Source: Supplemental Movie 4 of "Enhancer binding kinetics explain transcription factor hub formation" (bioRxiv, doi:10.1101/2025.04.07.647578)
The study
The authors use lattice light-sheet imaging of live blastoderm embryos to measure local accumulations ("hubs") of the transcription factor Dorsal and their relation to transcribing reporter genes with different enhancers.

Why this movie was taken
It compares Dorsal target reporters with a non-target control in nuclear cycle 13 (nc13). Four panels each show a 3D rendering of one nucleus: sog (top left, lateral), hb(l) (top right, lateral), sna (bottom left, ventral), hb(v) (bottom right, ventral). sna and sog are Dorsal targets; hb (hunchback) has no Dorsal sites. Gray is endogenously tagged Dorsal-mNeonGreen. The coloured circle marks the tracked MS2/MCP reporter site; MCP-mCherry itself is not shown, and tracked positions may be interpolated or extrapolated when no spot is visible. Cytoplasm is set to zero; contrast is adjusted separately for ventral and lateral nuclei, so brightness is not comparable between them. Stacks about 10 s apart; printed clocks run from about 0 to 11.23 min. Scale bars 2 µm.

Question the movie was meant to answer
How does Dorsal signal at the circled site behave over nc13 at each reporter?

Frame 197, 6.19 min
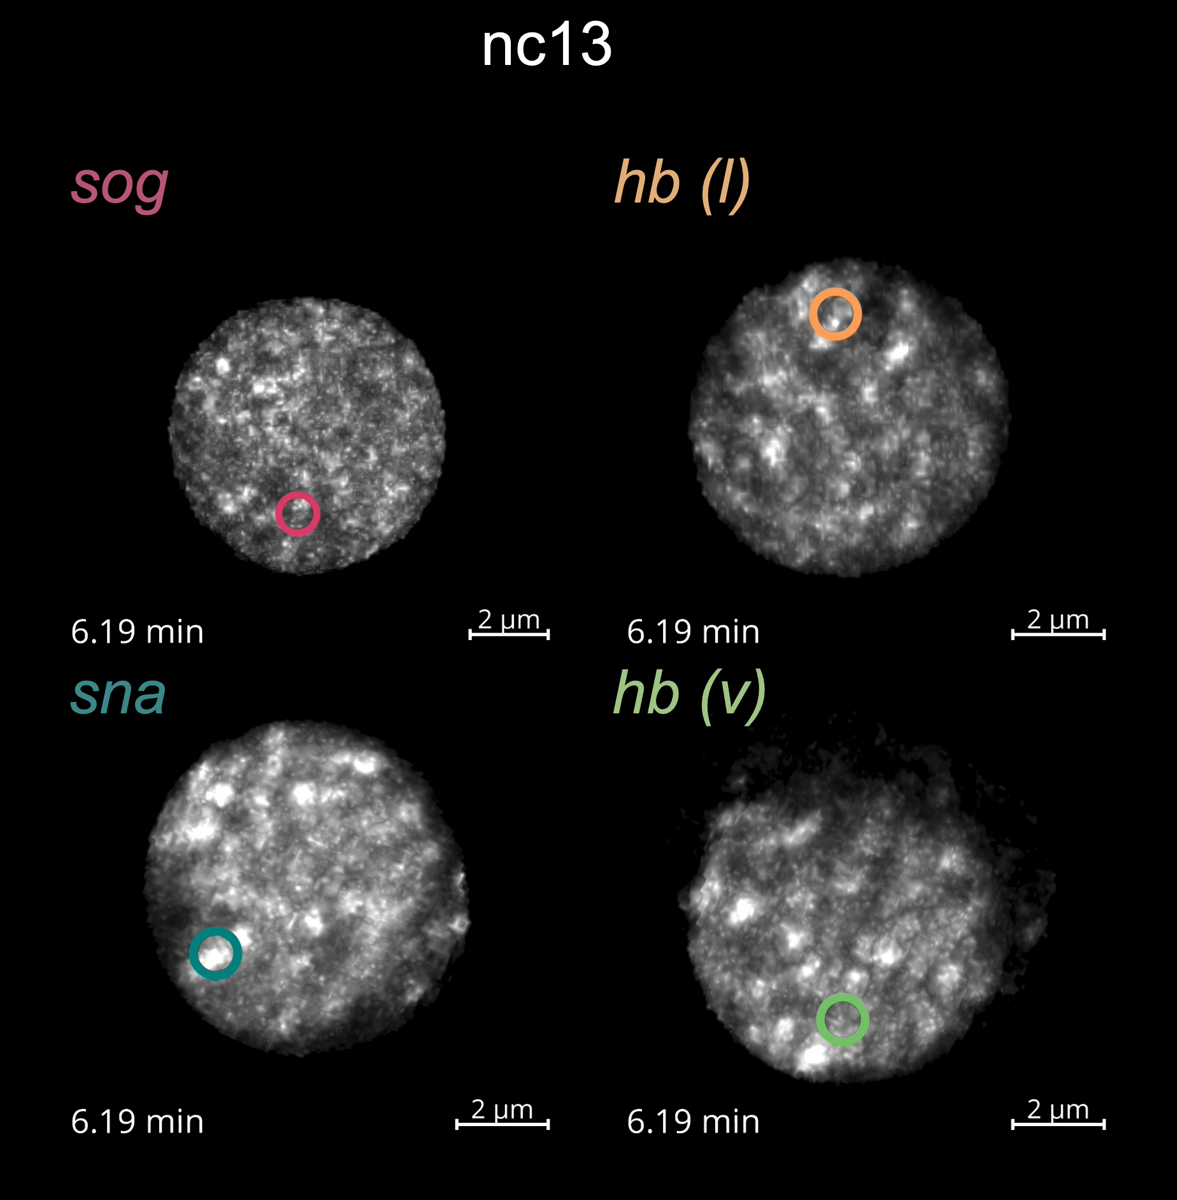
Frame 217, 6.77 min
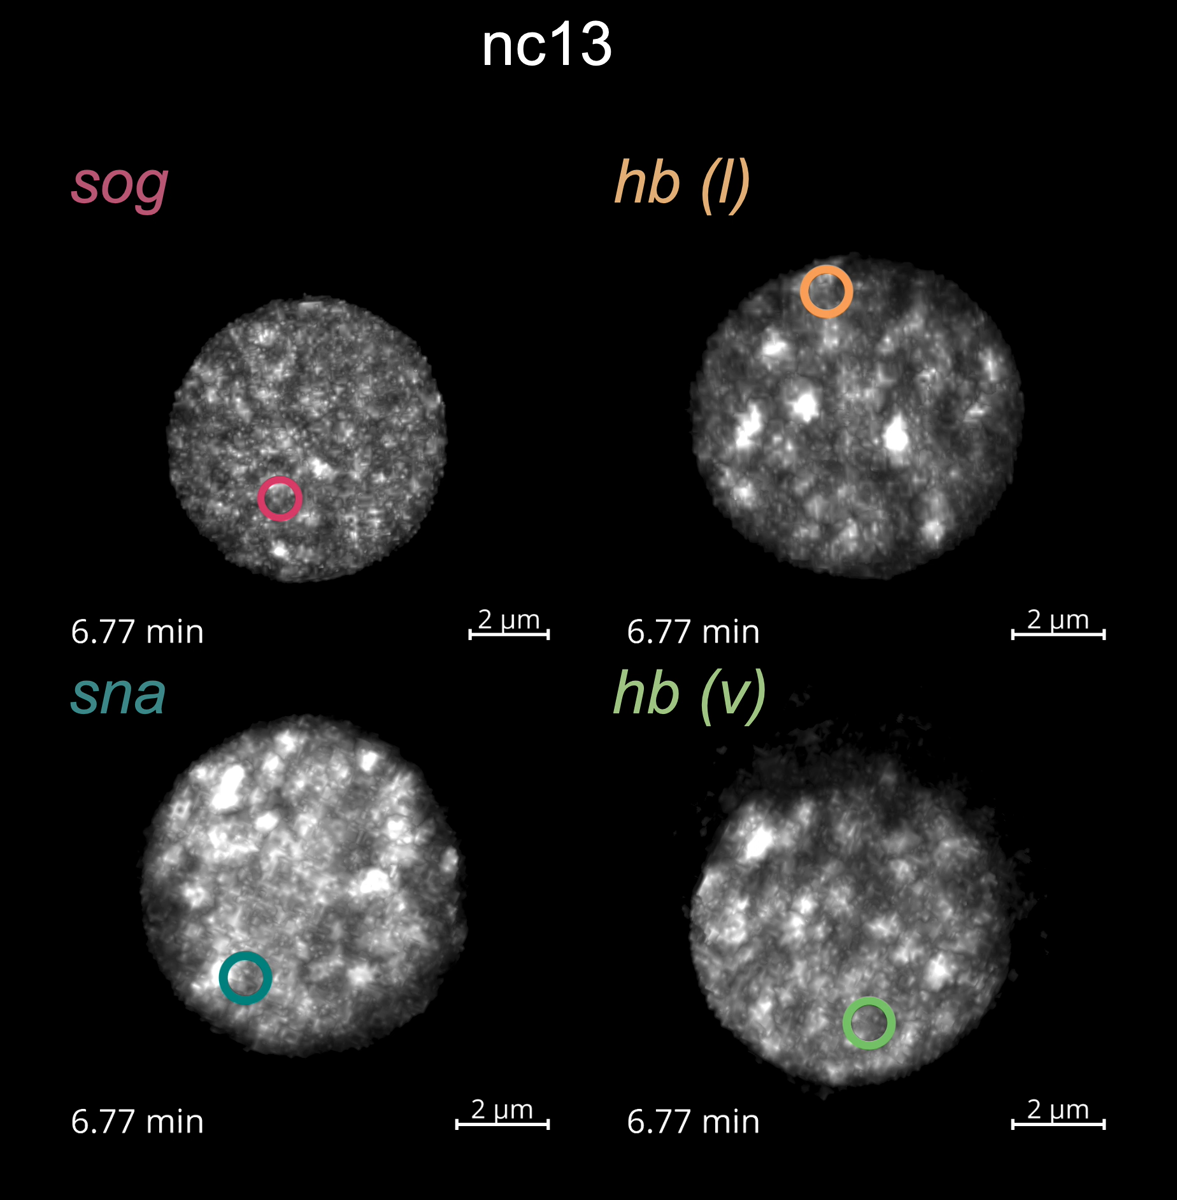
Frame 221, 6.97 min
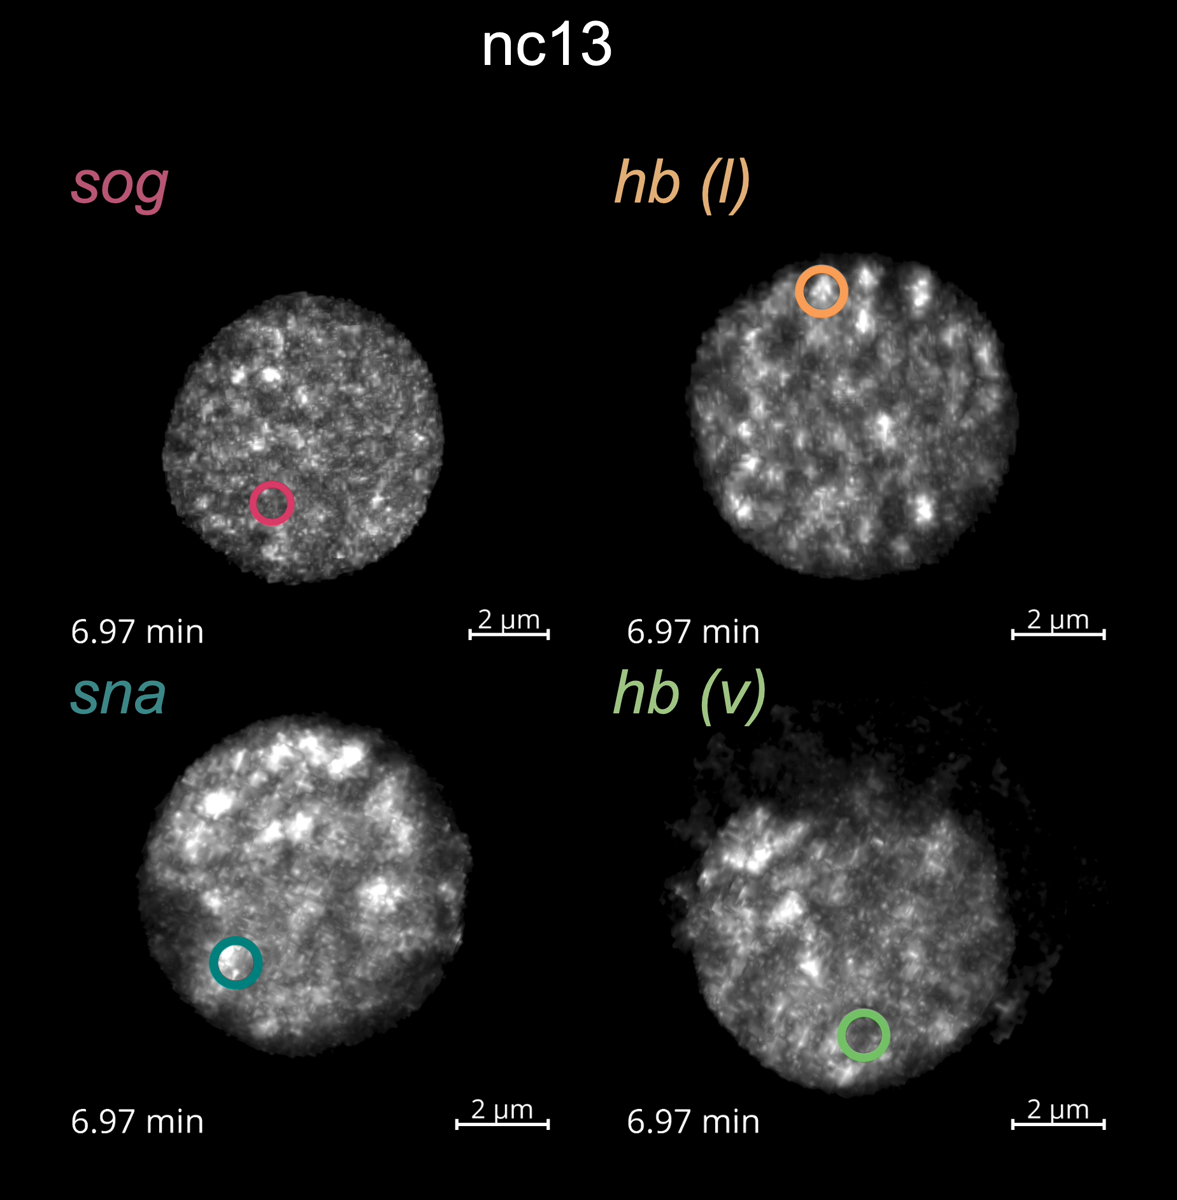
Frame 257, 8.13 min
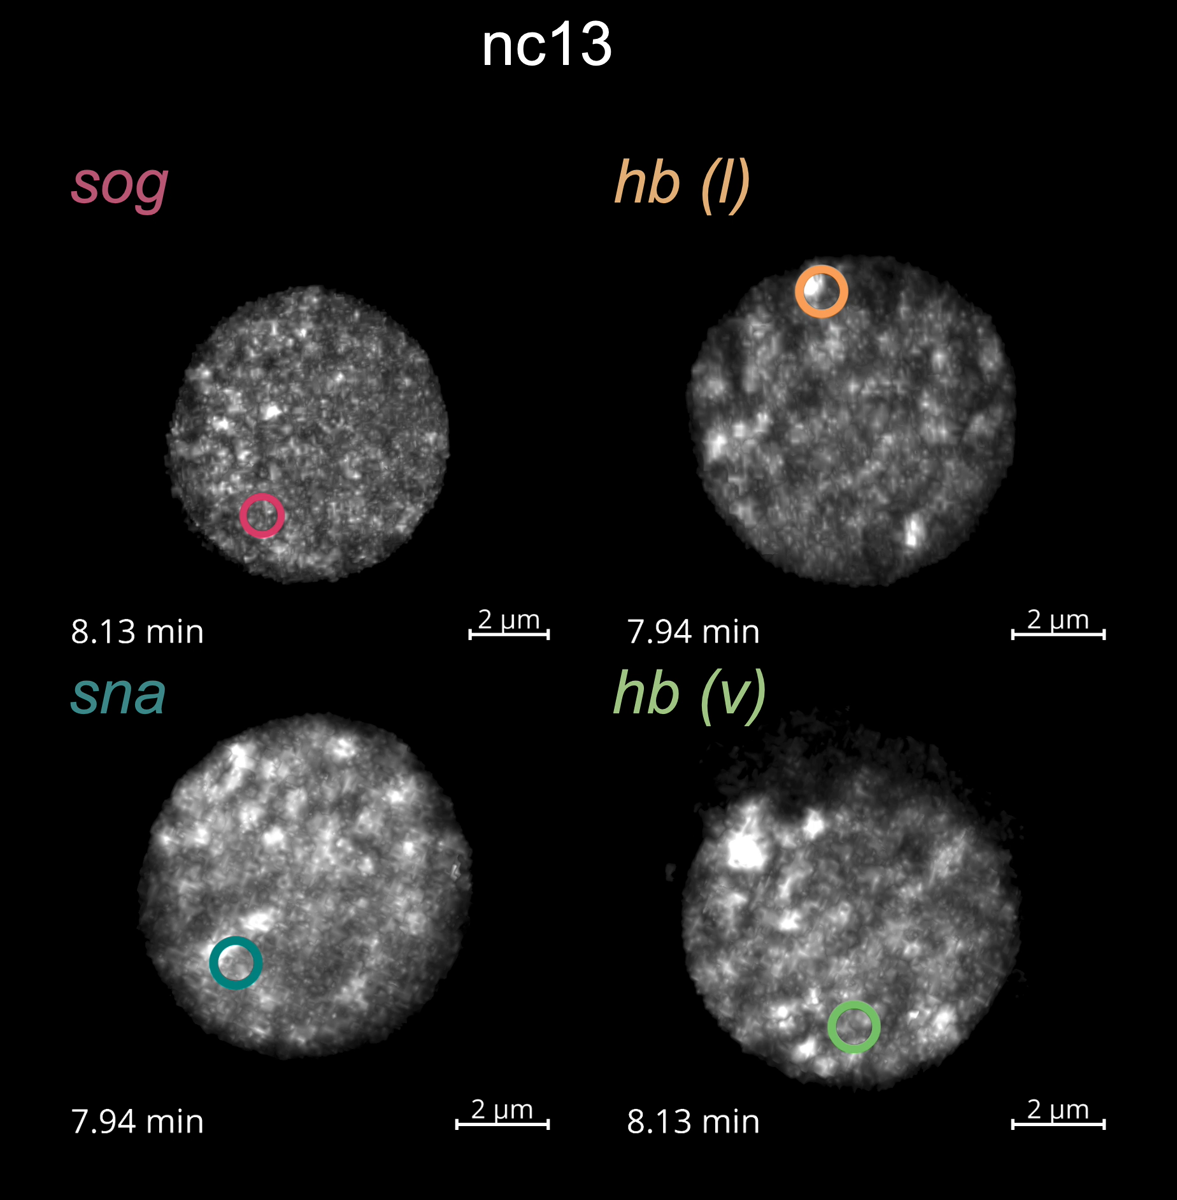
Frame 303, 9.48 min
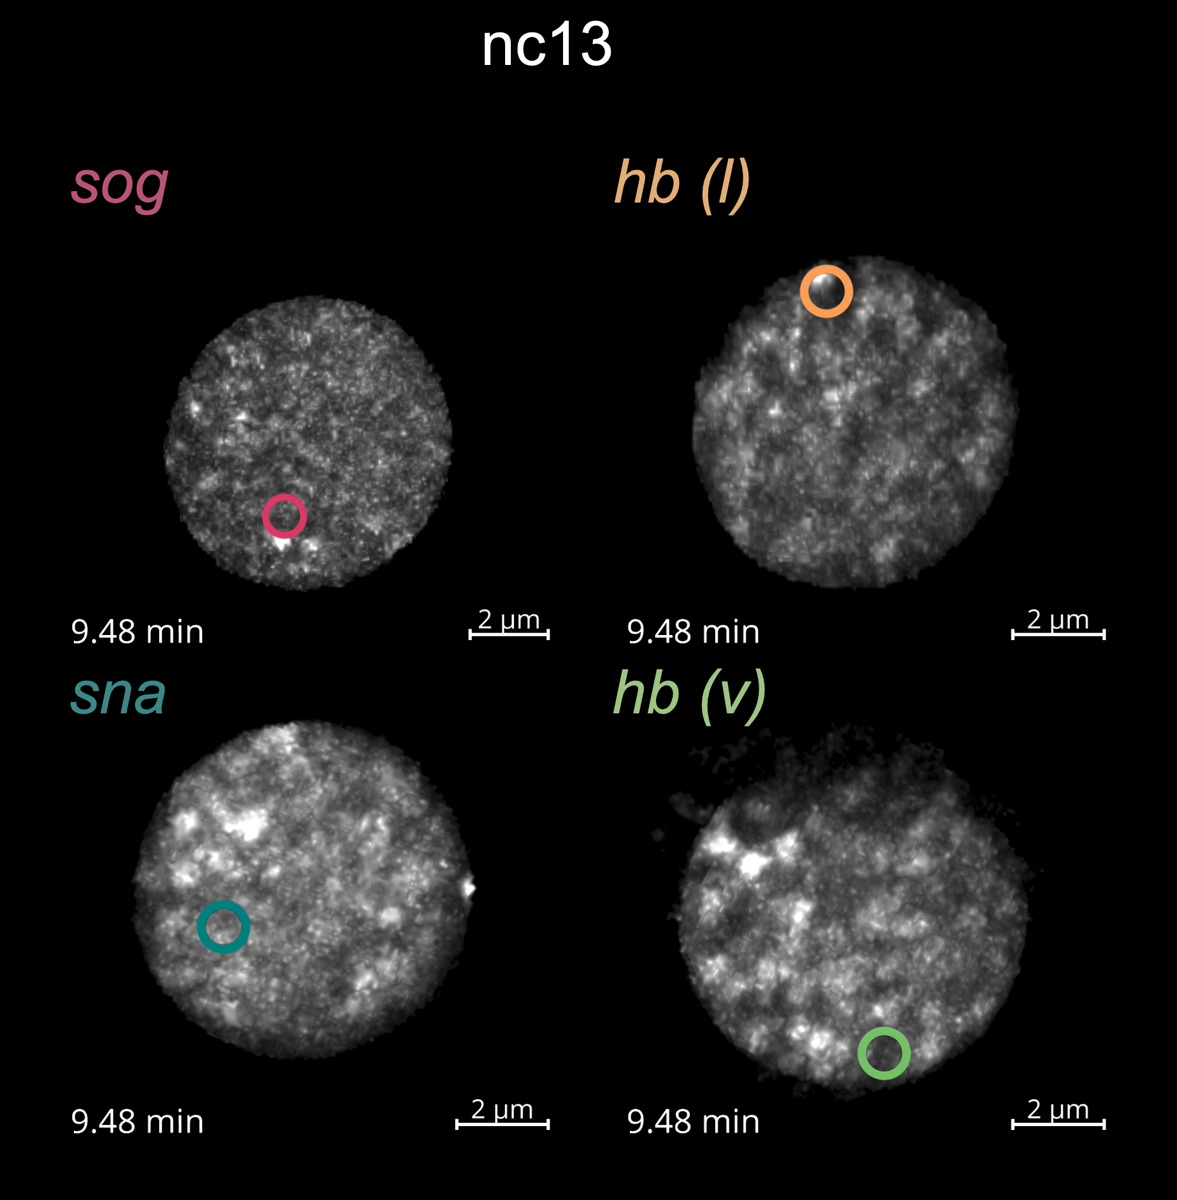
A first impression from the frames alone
One Dorsal accumulation in the hb(v) nucleus keeps its place for about 4 min while other patches turn over. Seen: an elongated Dorsal patch is present by about 6.0 to 6.4 min, becomes compact and very bright around 7.7 to 8.3 min, splits into lumps near 9.3 to 9.5 min and can still be recognised at about 10.3 to 10.45 min in much the same nuclear region. It outlasts and outshines every signal at a tracked target. Most other patches reorganise between stacks. Inference: this is either a high-occupancy chromatin cluster (several endogenous Dorsal targets, accessible or satellite-rich chromatin) or a stable condensate or aggregate. Its change from elongated to compact to multi-lobed suggests a deformable assembly, or several neighbouring chromatin sites moving together.

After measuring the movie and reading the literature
One Dorsal patch lasts minutes in one nucleus
In one of four fly-embryo nuclei shown, a bright patch of the gene-regulating protein Dorsal, far from the gene being tracked, stays in nearly the same projected place for over four minutes while most other patches are lost between successive images; what it is bound to, and even its depth, cannot be told from the movie.

Three things could not be tested: the depth of the object, what DNA if any it touches, and whether such patches recur away from tracked genes. The run meant to answer the last returned nothing.

What is seen is narrow but solid. Dorsal forms many small accumulations in ventral nuclei, and the typical one is lost by the next stack. In one of the four nc13 nuclei, hb(v), a single patch on the far side from the reporter forms an unbroken track over 24 distinct stacks, 6.8 to 11.2 min, at z>=3; the longest other track in any of the four panels is 9. It is the brightest local maximum in 19 of those 24 stacks and first or second in 23. It moves about 0.2 um between stacks, similar to the circled locus, and lies about 1 um inside the projected outline. It lasts longer than the first reader said, but its start before 6.4 min is not secure. Its elongated, broad, lumpy and compact forms are visible, though clipping and projection limit what they mean.

Several measurements narrow the claim. At z>=1.5 the lead is only 26 stacks against 20. The patch brightens between about 6.6 and 8.1 min and then does not; its later high contrast reflects a falling nuclear background. The nuclear mask begins to leak on the same side as the patch appears. In nc14, 4 of 8 panels have tracks of 15-21 stacks at z>=3, one beside its circle, so long-lived patches are not unusual, while none of the 8 reaches 24.

The leading explanation, at about even odds, is a hub on unlabelled, strongly bound chromatin. The paper plots enrichment lasting 4 to 25 min in the long-lived class at sna, and 40% of events long-lived at endogenous sna, so such a duration is plausible. Its criterion is looser than mine and those data are nc14. The other ventral nc13 nucleus carries the same genes yet shows no comparable track, which counts against a standard target hub. A cytoplasmic clump seen through the mask is the main rival: ventral cytoplasm is full of bright puncta. Brightness does not follow leaked area (r=-0.41), but without depth this is not decisive. Successive hubs in one crowded place also remain possible.

In the figures and passages opened (Figs 1, 2, S1, S3), persistence is measured only at tracked loci and this patch is not mentioned. Figs 3-7 and other supplement figures were not opened. The nearest opened papers already describe long-lived Dorsal enrichment at targets and slowly moving Dorsal clusters. What is left is one more example, unidentified, in one nucleus: real and modest.

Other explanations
(1) Cytoplasmic Dorsal clump above, below or beside the nucleus, admitted by the nuclear mask; about 27%. FOR: ventral cytoplasm is full of puncta brighter than nuclear hubs; area leaked outside the nuclear outline rises from a median 5.1 um2 (2-5 min) to 7.4 (5-7 min) as the patch appears; the leak is on the same upper side; only 1 of 4 nuclei shows it. AGAINST: brightness does not rise with leaked area (r=-0.41, 6.7-11.1 min, including one mis-picked stack); the patch is about 1 um inside the outline; cytoplasmic puncta look more mobile by eye in S1 (not tracked). Depth is unknown, so it is not excluded.
(2) Different hubs succeeding each other in one crowded projected place; about 15%. FOR: 0.6 um tolerance, stack-to-stack shape changes, two lumps at 9.3-9.5 min, and 15-20-stack tracks elsewhere at low threshold. AGAINST: at z>=2.5 no other nc13 track exceeds 9 stacks.
(3) Condensate or aggregate not tied to particular DNA; about 5%. Shape changes are compatible; exchange and fusion were not measured and clipping exaggerates shape change.
(4) Satellite or heterochromatin focus; about 3%. No marker.
Repeated frames and whole-nucleus drift are excluded as sole causes (24 distinct stacks, centred coordinates). Falling background accounts for much of the late rise in ratio, but not for the persistence.

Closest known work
Nearest opened: PMC13651869 (published version of the source; passages read). Same: long-lived Dorsal enrichment exists at target loci. Differs: only tracked loci are followed. Left as new: one untracked patch in one nc13 nucleus, 24 stacks, of unknown identity.
PMC12947891 (opened in part): ventral Dorsal-mNeonGreen; DNA-bound and slowly moving Dorsal clusters above a concentration threshold. Differs: correlation spectroscopy and particle tracking; no minutes-long single patch in the passages read.
Not opened, abstracts only: PMC12026892 (first preprint version of the source); PMC6307861 and PMC5666676 (dynamic Zelda and Bicoid hubs); PMC13004947 (a stable RNA polymerase II cluster at active genes).

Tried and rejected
Needed tests not run: depth in raw 3D stacks (not available), distance of long tracks from circles (a check returned nothing), circle-interior signal, lifetimes of cytoplasmic puncta in S1, other nc13 ventral nuclei. No calls remain.
Checks failed; a check stopped on an empty panel and was rerun. First crop cut off the top of nuclei, redone in a check. Raw ratio thresholds disfavoured lower-contrast nc14 panels; per-stack z-scores then gave nc14 tracks up to 21 stacks at z>=3 and up to 82 at z>=2 (S9 snaPE), which lowers the apparent rarity. Leak-drives-brightness was tested and not supported. Dropped on rechecking: a continuing gain in brightness to the end of nc13; the count 18 of 24 (is 19); the 3.6 um lower bound on distance to the circle (one mis-picked stack).

